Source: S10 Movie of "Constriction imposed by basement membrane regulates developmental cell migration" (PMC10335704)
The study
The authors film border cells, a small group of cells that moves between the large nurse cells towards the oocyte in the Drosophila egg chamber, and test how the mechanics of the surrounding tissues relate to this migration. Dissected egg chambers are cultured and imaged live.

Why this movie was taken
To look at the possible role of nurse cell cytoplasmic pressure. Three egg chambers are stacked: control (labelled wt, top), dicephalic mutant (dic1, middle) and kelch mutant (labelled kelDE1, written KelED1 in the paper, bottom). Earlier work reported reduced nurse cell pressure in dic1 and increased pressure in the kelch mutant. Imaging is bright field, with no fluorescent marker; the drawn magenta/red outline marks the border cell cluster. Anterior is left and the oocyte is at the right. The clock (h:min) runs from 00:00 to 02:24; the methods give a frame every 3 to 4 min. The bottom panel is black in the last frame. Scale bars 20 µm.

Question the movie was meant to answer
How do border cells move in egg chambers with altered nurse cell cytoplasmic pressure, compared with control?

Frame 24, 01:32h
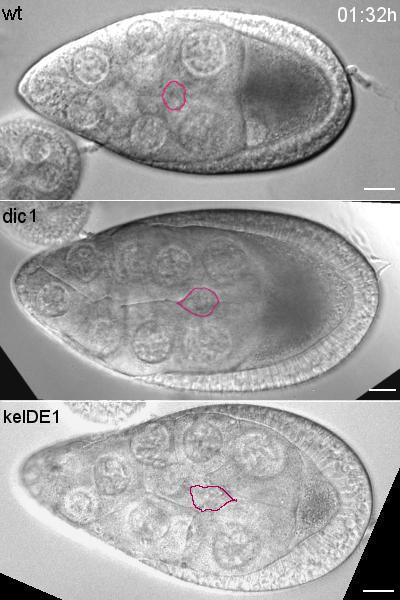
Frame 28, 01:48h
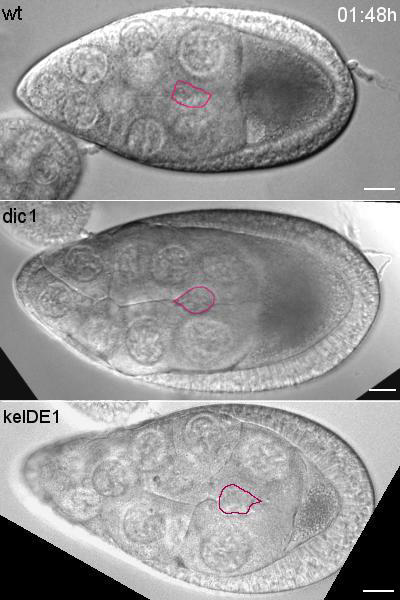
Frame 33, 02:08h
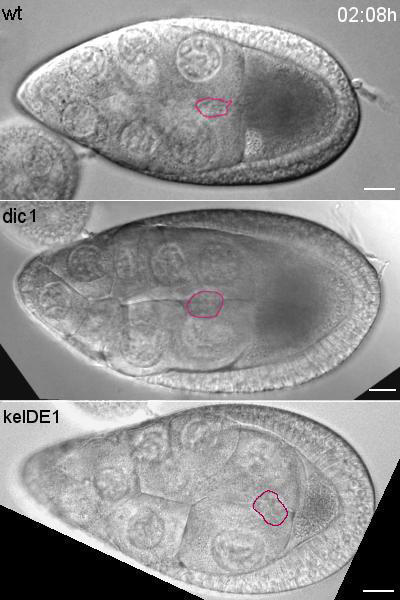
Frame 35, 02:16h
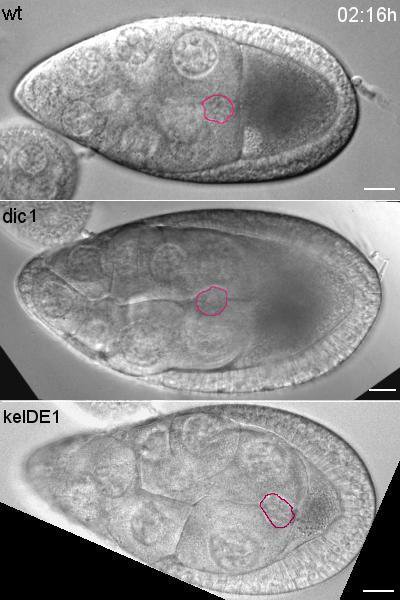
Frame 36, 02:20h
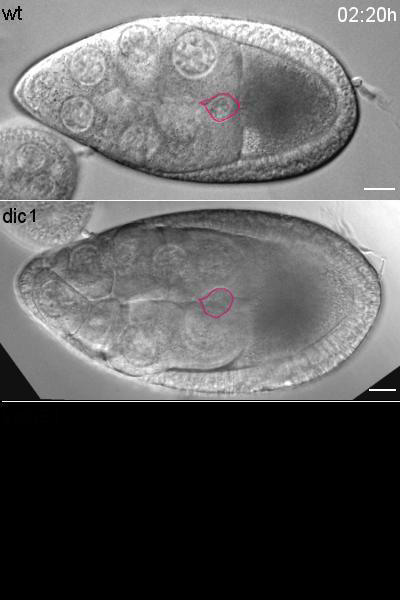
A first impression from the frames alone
The dic1 germline loses close contact with the overlying epithelium while border cells stall and then restart. Seen: a thin seam along one flank becomes a broad dark band, clearest from frame 28 to 37. The control and kelch chambers develop nothing comparable. The band thickens through both the stall and the restart, so it is not a simple brake. Inference: low germline turgor, weak germline-epithelium adhesion or fluid entry could open the gap. If low pressure lets the germline detach, the mutant changes the mechanical coupling between epithelium and germline as well as pressure, which would confound the comparison. Decline in culture and focus drift are the main alternatives.

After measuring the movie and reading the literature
Dark cleft opens beside nurse cells in dic1
In the one dicephalic egg chamber filmed, a dark cleft appears between the nurse cells and the surrounding epithelium during the second and third hour of culture, but one chamber in one optical view cannot show whether it is fluid or whether the mutation or culture causes it.

The decisive tests, dye or 3D membrane imaging and replicate dic1 chambers, cannot be run on this movie. What follows concerns one plane of one dic1 chamber.

The germline normally lies flush against the apical face of the follicular epithelium. In the dic1 chamber the lower interface is a faint line until about frame 19 (01:12), then darkens steadily: depth rises from 10% to 45% of local brightness by frame 37. Next to the oocyte corner the nurse-cell edge recedes by about 9 px while the chamber outline stays put, leaving a wedge 6-7 um deep. Along the rest of the flank the change is mostly darkening: width at half depth only goes from about 4 to 5 px. So the cleft is convincing at its posterior end and less certain elsewhere.

The first reader's framing needs narrowing. A continuous band is seen in 1 of 3 chambers, but the upper dic1 interface darkens too (0.11 to 0.34), so it may not be confined to one flank. Kelch gains a dark pocket at one nurse-cell corner. Both wt flanks darken slightly in the last frames, without a wedge. The border cells stall at about frames 20-31 and restart, and the band deepens through both, as the reader said.

The cause is untested. Nurse cells rounding up in culture would explain the broad, late onset and the mild kelch change. Reduced dic germline growth and lower pressure could make dic1 more prone to it. A slow focus or refraction change also remains possible: nurse-cell texture fades as the band deepens, although the texture of the epithelium beside the band does not, and no abrupt focus jump marks the onset. Three other movies opened are fluorescence-only and cannot test any of this.

The source paper shows the cleft without comment. S8 Fig H' is this chamber at 2h32 with the band visible, and H at 0 min lacks it; only speed is plotted. In rebuttal the authors call the mutant data preliminary and say they excluded degenerating Kel chambers and kept those that looked healthy, citing this movie. The nearest known result is nurse-cell detachment from follicle cells lacking E-cadherin, later in oogenesis. What remains new is only this time course in one chamber.

It is a caution about an example chamber and a reason to check the authors' Z stacks. It does not overturn the speed comparison, which rests on about seven dic1 chambers.

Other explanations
1. Low germline pressure or growth in dic1 allows detachment (about 25%). FOR: reduced germline growth in dic; a reviewer cites about 4-fold lower pressure; the continuous band is in dic1 only (1 of 3). AGAINST: contact looks close for the first ~70 min, so low pressure alone is insufficient; kelch shows a mild pocket; n=1.
2. Slow focus, displayed-slice or refraction change darkening an existing seam (about 25%). FOR: mostly darkening rather than widening, and nurse-cell texture falls as depth rises; authors say suspended chambers can be partly out of focus. AGAINST: no jump in frame-to-frame correlation at onset (0.52 to 0.76, smooth); epithelial texture beside the band is unchanged; edge recession at the wedge.
3. Early centripetal cell ingression or matrix secretion at the oocyte corner (about 5%). FOR: wedge location. AGAINST: centripetal cells enter between oocyte and nurse cells; this band is featureless and runs about 60 px anteriorly.
4. Primary adhesion loss (about 5%). FOR: follicle-cell E-cadherin loss causes nurse-cell detachment. AGAINST: no adhesion data for this chamber.

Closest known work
NEAREST: PMC13199287 (passages opened): nurse cells lose contact with, or fully detach from, follicle cells depleted of E-cadherin. Same kind of separation; differs in stage (dumping), cell type (anterior follicle cells) and genotype.
PMC7703951 (passages opened; images not viewed): same dic and kel mutants, pressure and epithelial flattening; no cleft in passages read.
PMC10112906 (passages opened): centripetal ingression at the same corner; cells enter, no cleft reported in passages read.
PMC10335704 (source, opened): shows the cleft, does not discuss it.
LEFT AS NEW: only the time course of a stage 9 cleft over columnar cells in a single dic1 chamber.

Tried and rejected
Black top-hat area in fixed boxes failed its positive control. Filled-outline centroids were too noisy; bounding-box midpoints used. A splice or abrupt focus jump at dic1 onset was rejected by smooth frame-to-frame correlation; slow focus change was NOT rejected. Panel dimming rejected by local normalisation. Chamber shrinkage in height rejected because outer edges are fixed. 'Wt shows nothing' was narrowed, because both wt flanks darken a little late. Nine literature searches found no report of this cleft in dic1 in titles or abstracts.

